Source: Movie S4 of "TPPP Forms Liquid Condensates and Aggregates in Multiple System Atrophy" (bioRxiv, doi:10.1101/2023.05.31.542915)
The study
TPPP (tubulin polymerization promoting protein) is a microtubule-nucleating protein of oligodendrocytes, the myelin-making cells of the brain. The authors study its physical behaviour in solution, in cultured oligodendrocytes and in human brain tissue.

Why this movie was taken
It is part of the tests of how oligodendrocytes respond to TPPP pre-formed fibrils (PFFs), made by shaking purified recombinant TPPP and then breaking it up by sonication. Primary oligodendrocytes immunopanned from rat pups were imaged live from day 1 in vitro with a 10X objective, with no transfection reagent. Left panel: control. Right panel: 0.07 µM TPPP PFFs. White signal is a fluorescent annexin V dye, which binds exposed phosphatidylserine and is used to detect dying cells; cells without the dye signal are not otherwise labelled. One frame per hour, clock printed from 0 to 119 hours; half the medium was changed every 2 days to refresh dye and PFFs. Scale bar 100 µm.

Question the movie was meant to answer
How does annexin V labelling change over time in control and PFF-treated cultures, and do the two differ?

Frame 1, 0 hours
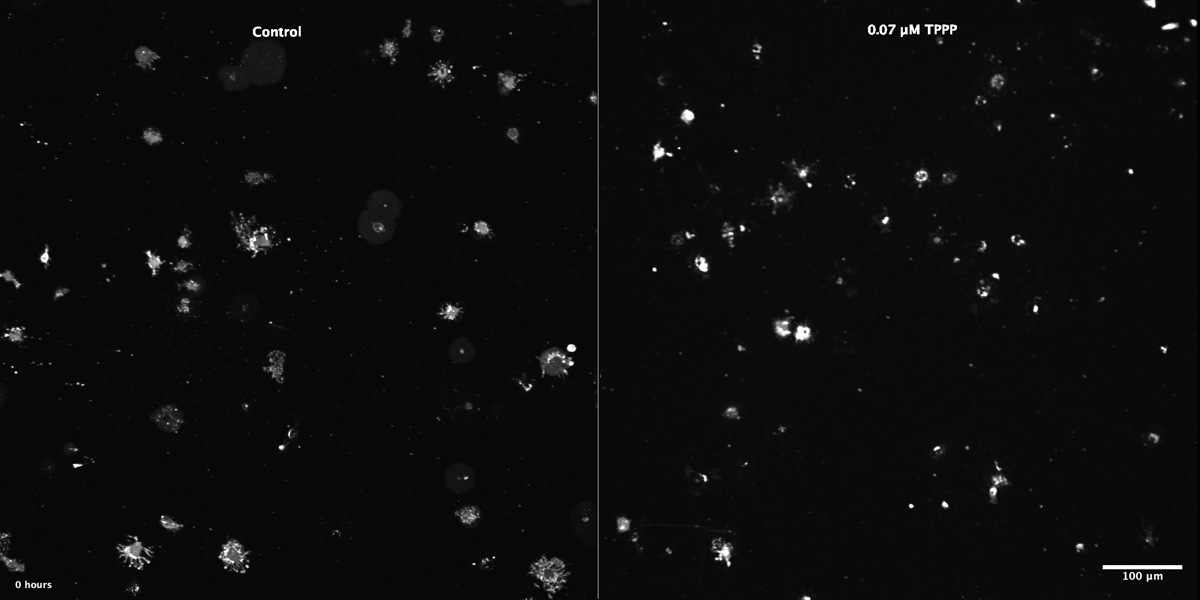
Oligodendrocyte-lineage cells freshly purified from rat pup brain are beginning to differentiate here. Over several days in culture, such cells normally extend branched, microtubule-filled processes and then membrane sheets, without needing axons. TPPP helps nucleate microtubules in those processes; the experiment asks whether fibrils of the same protein, supplied from outside, harm the cells. Living cells keep phosphatidylserine on the inner leaflet of the plasma membrane. Apoptotic cells scramble it to the outside, where annexin V binds, and ruptured cells also let the dye reach the inner leaflet. Healthy cells are therefore dark, so the movie shows labelled cells and debris, not the fraction dying.

Both cultures already contain scattered annexin-positive cells, probably casualties of dissection, panning and plating. In the control, many labelled cells are broad and granular with short radiating process remnants, and a few carry pale, round balloons, probably swollen membrane of ruptured cells. In the PFF culture, labelled cells are mostly smaller: compact bodies, fragments, and rings of bright patches, as expected for dye on the surface of rounded, blebbing cells. This starting difference may reflect plating or field choice; one frame cannot assign it to fibrils. Control death is clearly not zero, so any PFF effect must be judged as change from these unequal baselines.

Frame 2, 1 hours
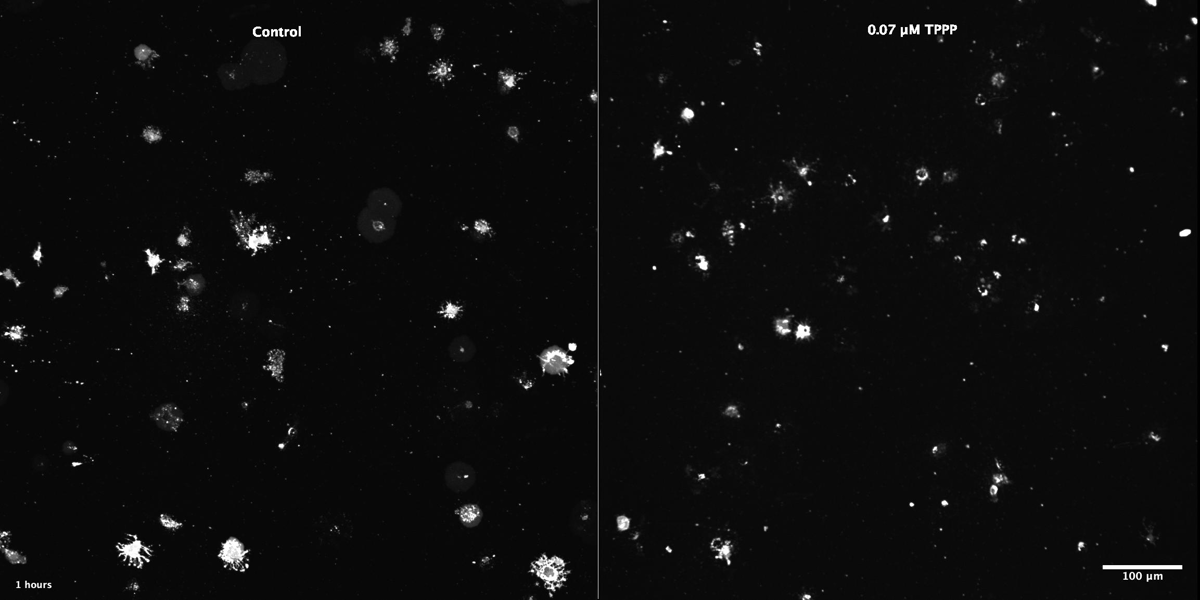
Annexin V signal rises on every dead or dying body in the control, most on the broad cells, while few new cells join them. The broad cells with process remnants gain about one and a half to two times over their bodies and stubs without moving or spreading; smaller granular remnants gain only a tenth to a third. A rise shared by all of them probably means that dye is still binding or the image is still settling. The extra gain of the broad cells may come from membranes that are becoming leaky, giving dye access to the inner leaflet, or simply from more exposed membrane to fill. In a small cluster, the faint halo beside one labelled cell becomes a clearer, pale balloon, which fits late membrane failure and swelling.

The PFF culture shows no such rise: most compact bodies and fragments keep their place and dim slightly, while one patchy cell near the lower edge gains about half as much signal again. A bright, compact object newly at the outer edge could be a dying cell or drifting debris. One hour therefore gives no sign of rapid, widespread killing by the fibrils.

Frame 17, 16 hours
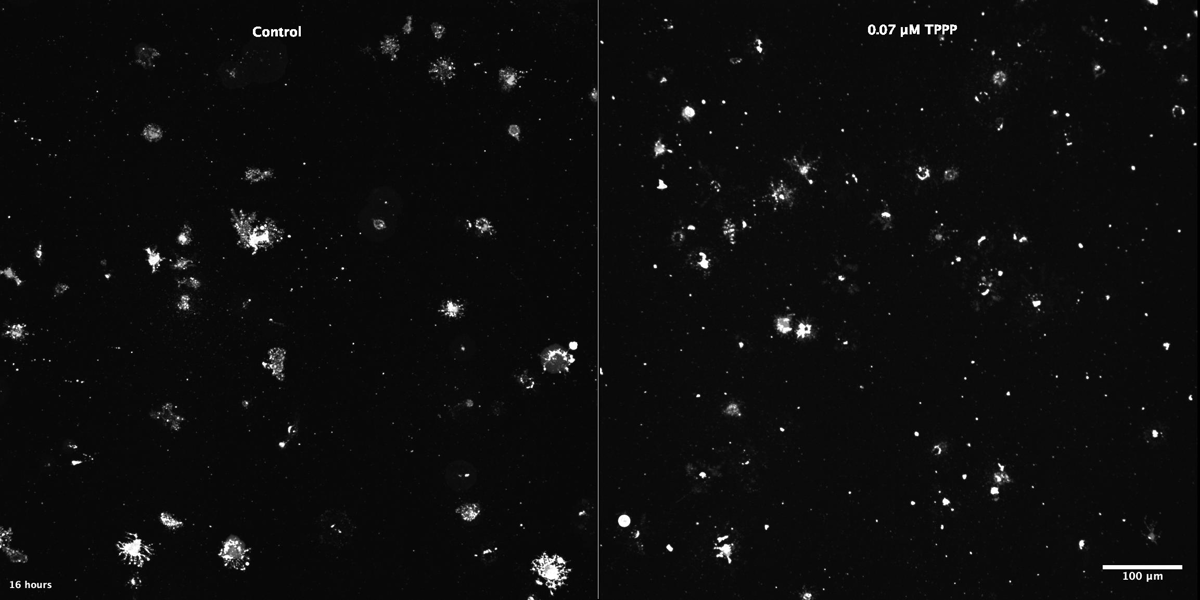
The two cultures now diverge: the PFF culture gains new annexin-positive material while the control mostly keeps the dead cells it began with. Many tiny labelled points appear across the PFF field, clearly by 6 hours and with more added through 16 hours, mostly away from the older dying cells; about 80 are new since the first hour, against about a dozen in the control. They are typically only 3–4 µm across, far smaller than the smooth labelled sphere described below, and those present at 6 hours neither grow nor brighten by 16. They are therefore more likely shed blebs, vesicles or dye bound to settled fibril clumps than shrunken cells.

Phosphatidylserine exposure advances more slowly on cells that were already marked: one PFF-culture spot widens into an arc around its cell body. A patchy cell becomes a smooth, strongly labelled sphere within hours and stays that way, as expected for a rounded dying cell.

In the control, the broad remnants and process stubs hold their shape. The pale balloons fade over hours, probably as ruptured membranes collapse or lose their contents. The persistence of remnants in both cultures suggests slow clearance, so the label records accumulated death and debris rather than current death alone.

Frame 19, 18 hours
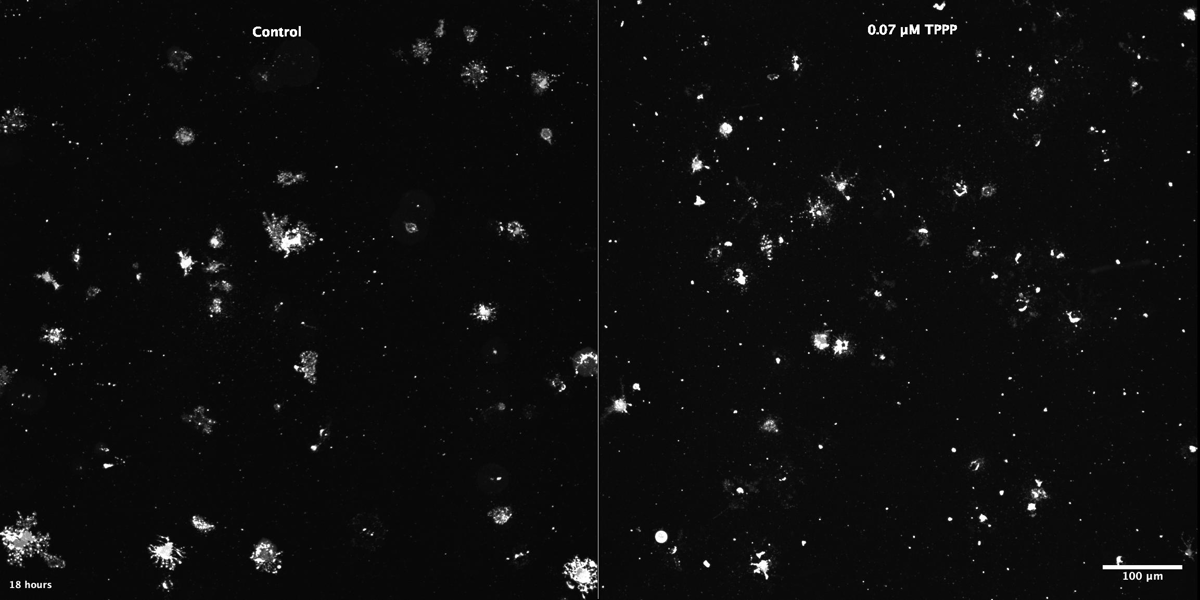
Neither culture shows a clear new wave of death over these two hours, and the contrast between them stands. Both fields shift together between 17 and 18 hours, so the labelled cells entering at the edges, including a large branched remnant in the control and a cell with process stubs in the PFF culture, were brought into view and are not newly dying.

Once that shift is allowed for, the control remnants keep their shapes, brightness and spacing, and the PFF culture's rounded sphere, ring-like cells and paired bright bodies persist too. Most of the small PFF-culture bodies also hold their positions relative to these cells, so they are probably settled or attached to the dish or to unlabelled cells rather than drifting. That does not tell apoptotic fragments from dye-binding fibril clumps. The annexin V therefore still reports mostly accumulated, slowly cleared death, and edge-to-edge counts across this shift would mislead.

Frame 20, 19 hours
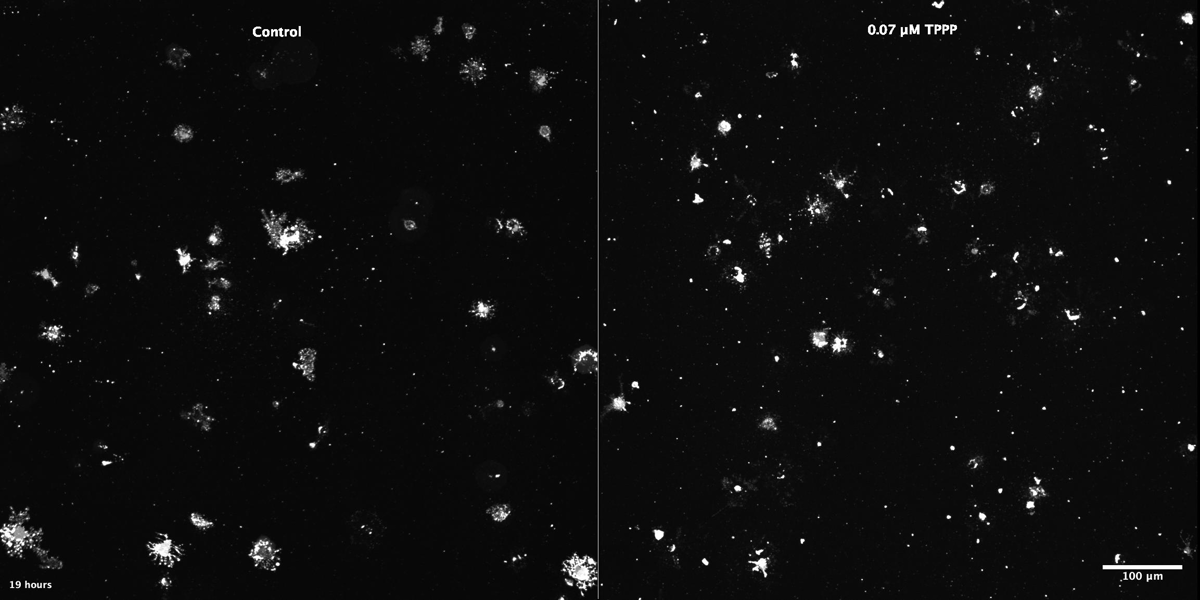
One dying cell in the PFF culture passes into a later stage, while both cultures otherwise hold steady. The smooth, strongly annexin-positive sphere near the lower edge, still round at 18 hours, is reduced within an hour to a small, irregular bright body at almost the same place. Probably its swollen membrane ruptured and collapsed, as happens when apoptotic cells go uncleared and turn secondarily necrotic. The sphere could also have detached and left a fragment behind, since one frame per hour misses the event itself. Either way, this is the fate of a cell already labelled, not a new death, and one such cell says little about fibril toxicity.

In the control, the broad remnants, process stubs and granular patches keep their form and relative spacing, apart from a slight shared shift of the field. Most small PFF-culture bodies also stay in place, so labelled area can shrink through collapse even though death is irreversible.

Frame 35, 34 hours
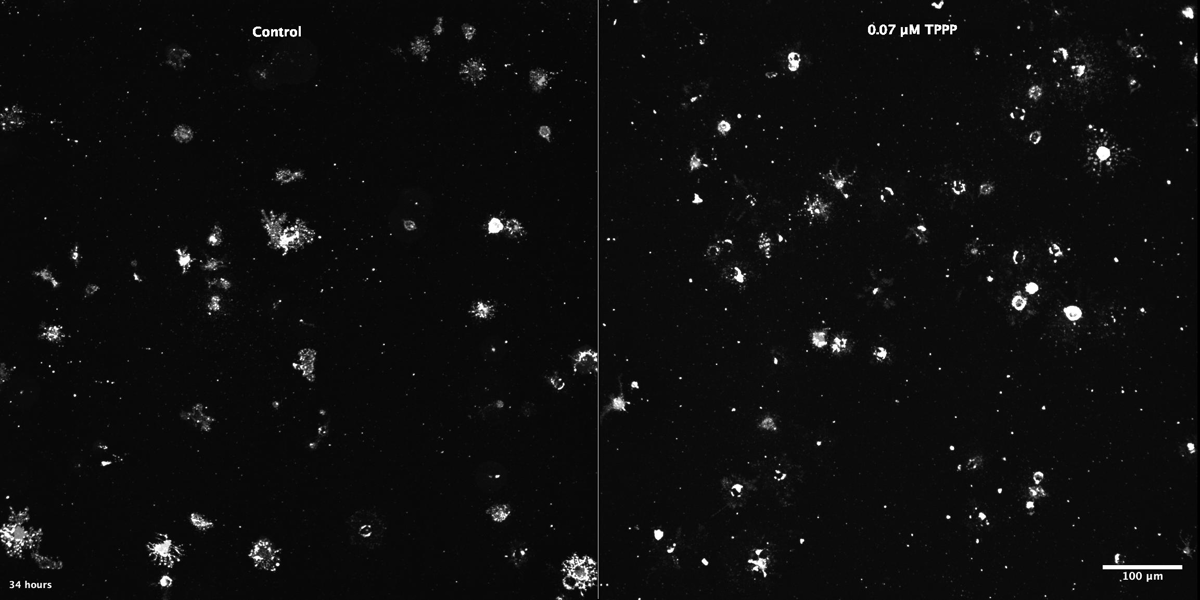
New cells are now dying in both cultures, more of them in the PFF culture, and the speed differs between cells. Several PFF-culture cells carry only a spot or crescent of annexin V at 19 hours. Over hours the label extends into a ring around the cell body, and in some it then fills the body. Probably phosphatidylserine exposure spreads from a local patch around the plasma membrane, and later leakiness lets dye reach internal membranes. Another cell is marked only by small patches at 24 hours, then within one hour shows a filled body and continuous, tapering branches; by 28 hours those branches are separate beads. This is direct evidence that a branched cell's processes fragment after dye enters.

A control cell also passes from crescent to ring to filled body, so this route does not require fibrils; the PFFs may make it more frequent. In both cultures these cells already carried their patch in the first hour, so exposure began before, or at the very start of, imaging. The tiny points added during the first day are mostly something else: nearly all stay single and isolated while the patched cells die. Older remnants mostly persist in both cultures.

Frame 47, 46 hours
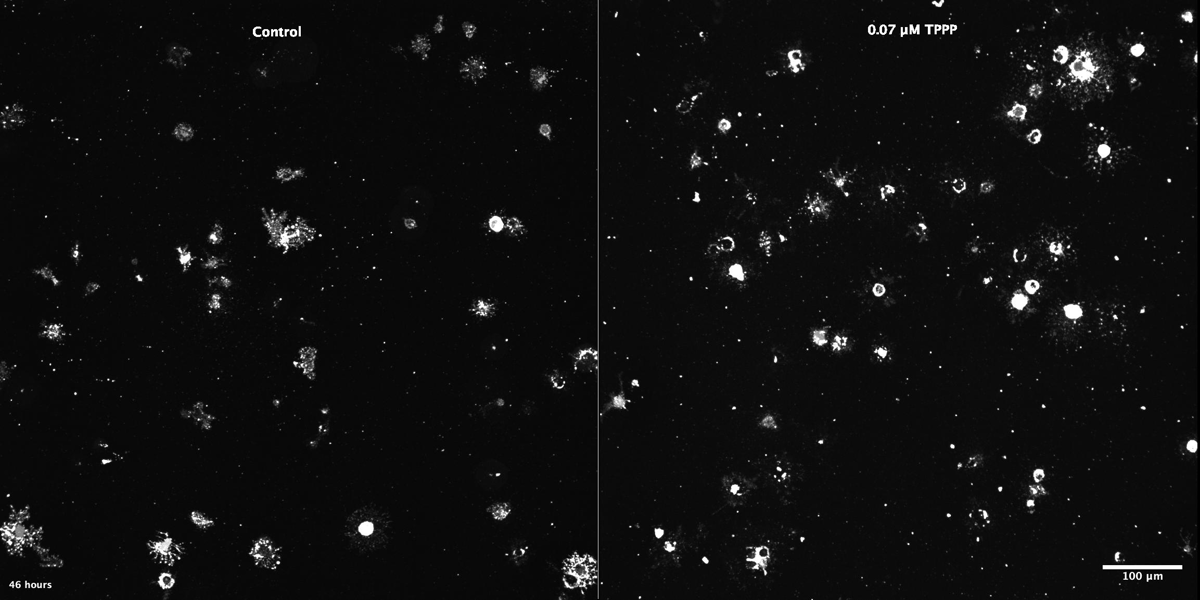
Cells that already carried partial annexin V patches are now completing their deaths, more of them in the PFF culture, but each at its own pace. One PFF-culture cell with a crescent and faint speckled halo at 34 hours brightens steadily from about 35 to 42 hours: the crescent closes around the body near 38, while a beaded field tens of micrometres wide strengthens around it. That field is probably its fragmenting processes or membrane sheet, so a cell that had extended an arbor is dying. Another goes from spot to closed ring between 40 and 42 hours, a small ring becomes a filled sphere, and a broken ring fills out only between 44 and 46 hours. Nearby crescents barely advance, so partial exposure can last many hours.

In the control, one partly ringed cell closes its ring by 37 hours and fills between 42 and 44, with a faint halo, while most older remnants persist. Ring-to-filled is not strictly one-way, as I implied earlier: a mostly filled body in each culture becomes a ring, perhaps through swelling or loss of contents. Fibrils may increase how often cells die, but these images cannot establish the cause.

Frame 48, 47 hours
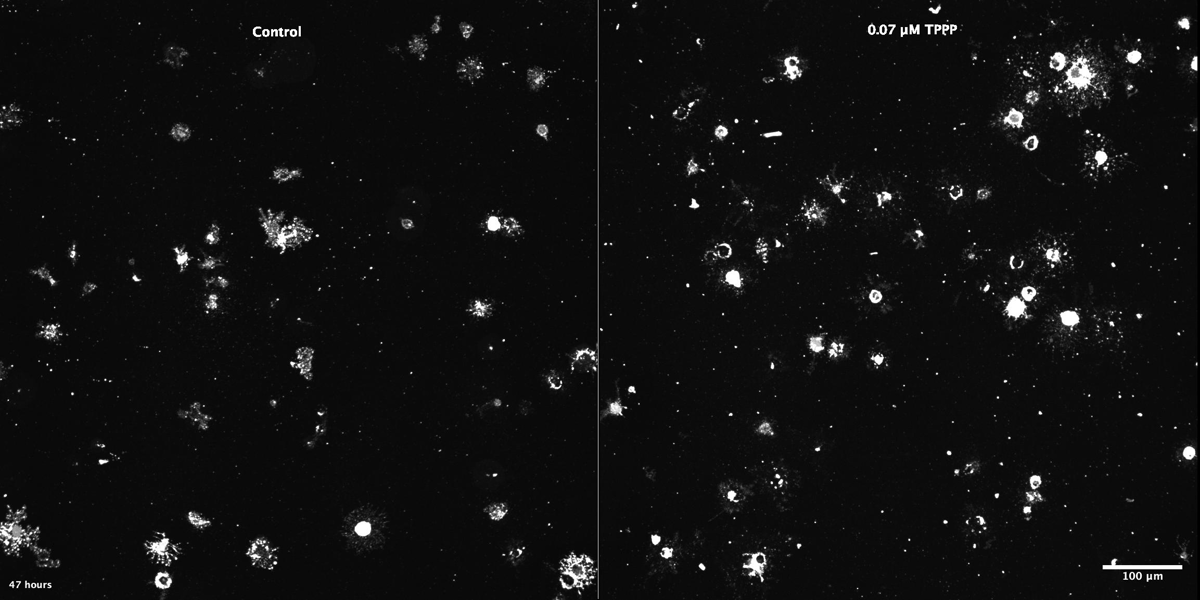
Neither culture shows a new wave of death in this hour, but every labelled body in the control and nearly every one in the PFF culture brightens together, by about 19% and 14% respectively, as both fields shift slightly. Old control remnants, which were steady the hour before, gain as much as dying cells do, so this is not a burst of phosphatidylserine exposure. Fresh dye from the scheduled medium change, due at about this time, is the likeliest cause; refocusing is another. The clearer beaded halos and crescents in the PFF culture are mostly explained the same way.

Two PFF-culture cells gain about a third, more than this shared step: the spiky cell whose broken ring has been filling over the last hours, and the filled cell beside a ring-shaped neighbour, which now shows short spikes around its rim. These are deaths already under way, probably with dye reaching further into body and process stumps. A nearby crescent stays open, again showing that partial exposure can last for hours.

Short rods newly present in the PFF culture all lie in the same direction, so they are probably loose labelled fragments drifting during exposure rather than newly dying cells.

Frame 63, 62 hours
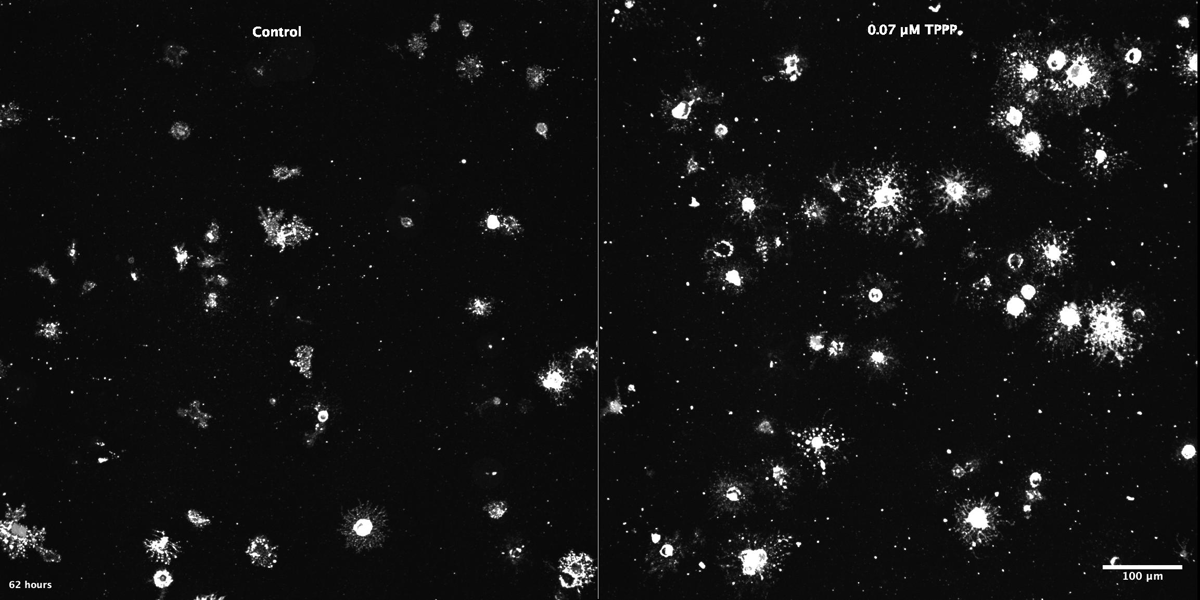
A wave of deaths sweeps the PFF culture, and many of the dying cells had built arbors. About a dozen cells brighten over both body and surroundings, against two in the control. The final step is abrupt: several cells pass from patches or a ring to a filled body with a visible arbor between one hourly image and the next. Two rings hold until 57 hours, then are filled and spiky by 59 and 60. Long partial phosphatidylserine exposure thus ends in a fast step, probably membrane rupture letting annexin V reach the inner leaflet. Another crescent has barely closed after 15 hours.

One cell, marked only by speckles through 50 hours, lights up by 51 as a dense arbor that is roughly 100 µm across by 54. Those speckles were therefore this cell's own first exposure, not only its filled neighbour's halo. Another shows continuous branches at 57 hours that are largely beads by 60, so processes again fragment after dye enters.

A broken control ring fills the same way between 53 and 54 hours. Fibrils may thus raise the frequency of a death common in differentiating oligodendrocytes, though unlabelled cell density remains unknown.

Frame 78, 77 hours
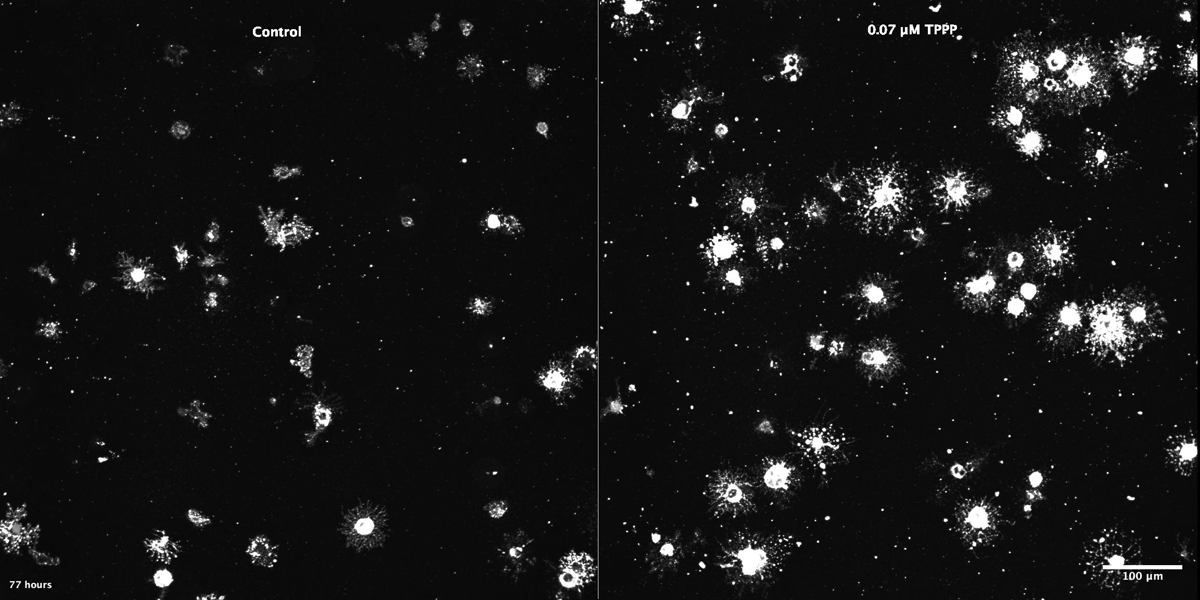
Deaths keep coming in the PFF culture at about the pace of the last wave: roughly eight to ten cells complete or begin strong labelling, against two or three in the control. Most were already marked by partial annexin V. A ring with a beaded halo fills between 64 and 67 hours as its branches become visible, and a long-standing broken ring holds through 67 hours, then is a filled, beaded body by 70. This supports a slow phase of patchy phosphatidylserine exposure ending in a fast step, probably membrane rupture, while a small ring nearby thickens without filling.

Body and arbor need not label together: one smooth, filled PFF-culture sphere gains a beaded surround only by 74 hours.

A control cell goes from a spot to a crescent by 72 hours and to a filled body with branches by 77, so the sequence is not fibril-specific. Most remnants persist in both cultures, so labelled area accumulates. The PFF excess is sustained, though living-cell density is still unknown.

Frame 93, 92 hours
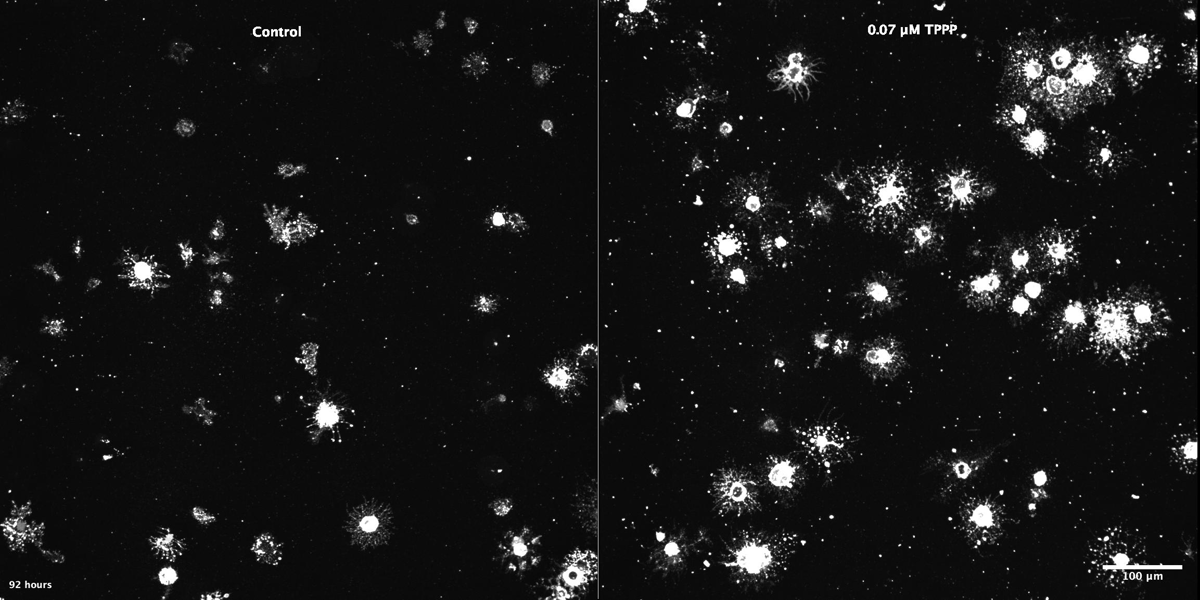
The pace of new labelling slows in the PFF culture, where four or five cells progress clearly against two or three in the control, so the two rates are now closer although accumulated PFF-culture death remains far greater. Perhaps fewer vulnerable cells remain, but without a live-cell label this is a guess.

A small PFF-culture ring thickens and gains a beaded surround by 80 hours. In the dense cluster, annexin V spreads through the matted surround by 82 hours and a new ringed body sharpens by 87. A long-blebbed cell barely changes through 84 hours, then shows curved, mostly continuous processes by 87, still recognisable at 92. Dye can therefore reveal an arbor before it breaks up, and beading need not follow within hours.

In the control, a patchy ring persists through 87 hours and is filled and spiky by 90; another branched cell fills by 92. The slow-then-abrupt route thus recurs without added fibrils, again consistent with late membrane rupture.

